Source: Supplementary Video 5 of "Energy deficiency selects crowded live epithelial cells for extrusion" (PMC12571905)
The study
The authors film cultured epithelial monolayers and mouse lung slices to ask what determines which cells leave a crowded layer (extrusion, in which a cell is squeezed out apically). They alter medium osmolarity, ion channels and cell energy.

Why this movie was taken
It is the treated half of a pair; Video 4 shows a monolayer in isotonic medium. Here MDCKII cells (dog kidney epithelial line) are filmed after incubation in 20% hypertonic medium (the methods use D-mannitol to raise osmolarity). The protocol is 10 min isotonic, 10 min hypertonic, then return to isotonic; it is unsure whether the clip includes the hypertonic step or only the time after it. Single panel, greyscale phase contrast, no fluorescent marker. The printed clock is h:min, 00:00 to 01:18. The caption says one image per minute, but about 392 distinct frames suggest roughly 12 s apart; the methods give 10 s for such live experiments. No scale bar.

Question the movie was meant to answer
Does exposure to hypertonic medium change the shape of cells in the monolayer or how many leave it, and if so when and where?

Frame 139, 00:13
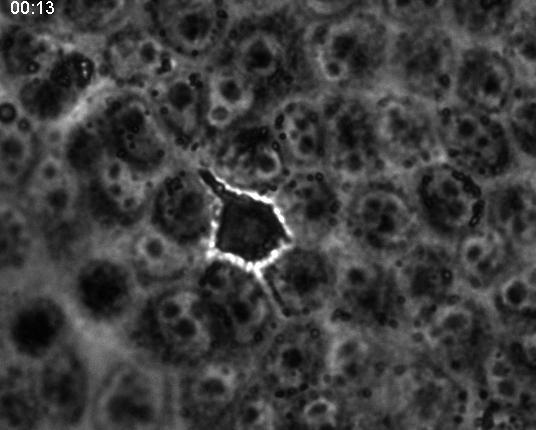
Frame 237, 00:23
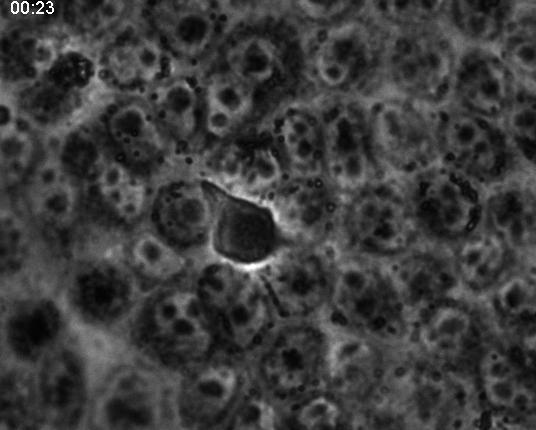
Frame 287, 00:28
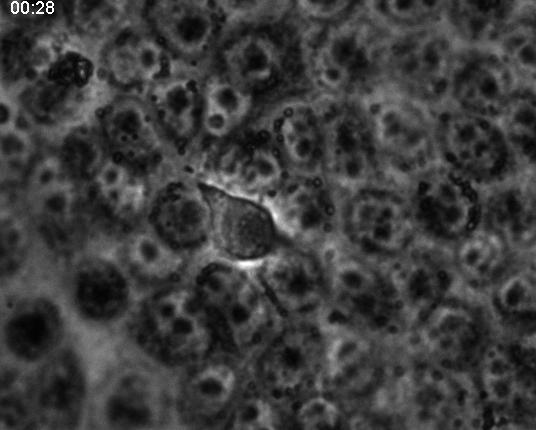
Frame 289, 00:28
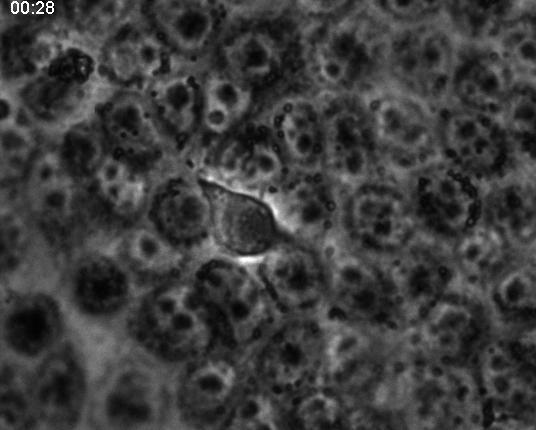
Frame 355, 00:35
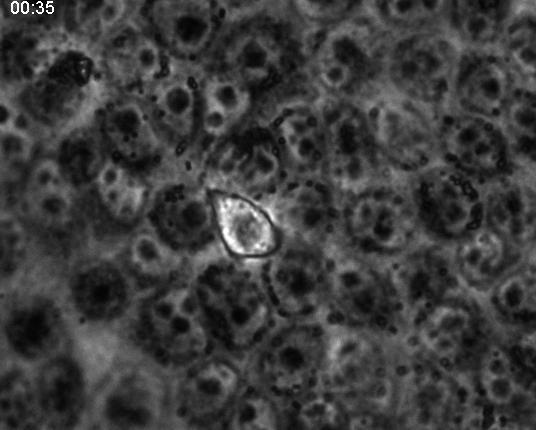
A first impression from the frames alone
Collapse appears successively in a contiguous chain, with the second cell at the tip of the first cell's spur. Frames: from 00:13 to 00:40 the first cell's spur points to the junction near the lower corner of the cell that collapses at 00:45. At that collapse a faint line runs from the corner toward the first cell. The cell between them follows at 00:48 and the cell below at 00:58. The spur retracts only about five minutes before the second collapse. Inference: the spur may have carried tension, or its release may have altered ion or junction state at the shared vertex. Other neighbours touching the first cell do not collapse, so transmission would be selective. Chance or a shared prior weakness remains possible with so few events.

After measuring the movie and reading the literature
First four shrinking cells touch; no proven relay
After a brief osmotic shock, the first 4 of 9 kidney cells seen to shrink formed one touching group, but over the whole movie shrinkage was no more clustered than chance, and the first cell's pointed arm was not shown to touch or trigger the next cell.

Two things come first. The tests that could show a cause (membrane label, voltage, cutting the spur, blocking gap junctions, more fields) could not be run. The tests that could be run on the whole field came out against a relay.

What is seen: after the hypertonic step, single cells darken, gain a bright rim and most later round up. In this field 9 of 62 hand-marked cells do so. The first 4 of the 9 form one touching group, at about 13.0, 45.4, 48.6 and 58.6 min. Events persist and stay within single cells, so focus or stage jumps do not explain them.

The spur story does not hold. The tip stays about 15-25 px short of the corner the second cell later shows, against a 70 px cell spacing. It withdraws smoothly and is gone about 7 min before that cell collapses. The faint line is no stronger than a control place before the second cell's onset and deepens fourfold with it (-6 to -25 grey levels). The first and second cells share at most a vertex.

Nor does the chain stand out once all events are counted. Touching pairs are 4 against 3.0 expected (p=0.33) and a cluster of four has p=0.21; no alternative definition reaches 0.05. Only 3 of 8 later events touch an earlier one, against 2.5 expected, and near events are not closer in time (r=-0.20, p=0.72). The contiguity of the first four is unusual (p=0.002-0.005), but that test was chosen after seeing the data. Nine events give little power, so facilitation is unproven rather than excluded.

In 1 of 4 other movies a similar order appears: in isotonic Video 6 one touching neighbour depolarises after the first cell while six stay low. It does so before the first cell rounds, against release of tension.

The source paper prints adjacent depolarised cells (Fig. 3a, Extended Data Fig. 5D) without comment on order, and plots the hypertonic experiment only as rates, volumes and areas. Clusters and lines of eliminated neighbours are known in fly epidermis, where they exceeded random simulations (PMC11472926); here they do not.

I judge independent collapse, with chance or an untested local weakness, most likely (65%), neighbour facilitation possible (25%), an earlier origin at the upper-left debris less likely (7%) and a spur mechanism unlikely (3%). This concerns one field of one treated movie.

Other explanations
1. Neighbour-to-neighbour facilitation by any route (about 25%). For: first 4 of 9 contiguous; C2-C3 lag 3.2 min; Video 6 pair. Against: 3 of 8 later events touch an earlier one (2.5 expected), no space-time correlation, C2 collapses before C3 although C3 lies between it and C1, and most neighbours of chain cells never collapse. With 9 events the tests have little power, so this is not excluded.
2. Tension carried or released by the spur (about 3%). For: spur axis points toward C2 and disappears about 7 min earlier. Against: gap, smooth retraction, line absent before C2's onset, C3 and C4 not at the tip, and in Video 6 the neighbour responds before rounding.
3. Chain begun earlier at the dark, bright-edged debris or cell upper left of C2 at frame 1 (about 7%): not excluded; C2 trails a tail toward it at frames 715-783.
4. Imaging artefact (focus, stage or splice): rejected for the events, which persist and are confined to single cells.

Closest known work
Nearest: PMC11472926 (opened): Drosophila larval epidermis, clusters and lines of neighbouring cells die together, shown to exceed random simulations, when ERK protection is lost. Same: contiguous elimination including lines, randomisation test. Differs: caspase-dependent, mostly near-simultaneous, in vivo; here osmotic shrinkage, irregular lags, and the randomisation test is NOT passed.
PMC12571905 (source, opened): same movie; adjacent events visible, not analysed.
PMC10108703 (passages): EGFR-mutant fly embryos, one extrusion starts a cascade. Differs: mutant, apoptosis-dependent.
PMC13621968 and PMC11558136 (search abstracts only): starvation extrusion wave; aPKC-driven collective extrusion.
Left as new: only that 4 early collapses in one hypertonic field are contiguous. No paper in my searches reports a spur predicting the next cell.

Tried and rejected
Spur tip touching C2: not seen. Sudden spur release: smooth retraction instead. Pre-existing C1-C2 line: no stronger than a control place before C2's onset. Whole-field clustering: non-significant in all 15 definitions. Later events preferring contact with earlier ones: non-significant in 6 of 6 definitions, p=0.16-0.68; space-time correlation absent. Crowding by neighbour spacing: no clear difference. Automatic event count in Video 4: 293 (main) and 212 (Video 4) flagged blocks, too unspecific to use. Measurement cautions: first Delaunay graph missed C2-C3, added by hand, distance graphs agree; rim traces of C3 and C4 caught C1's flash, so their onsets come from core traces and viewing; centres and spur tips were read by eye.

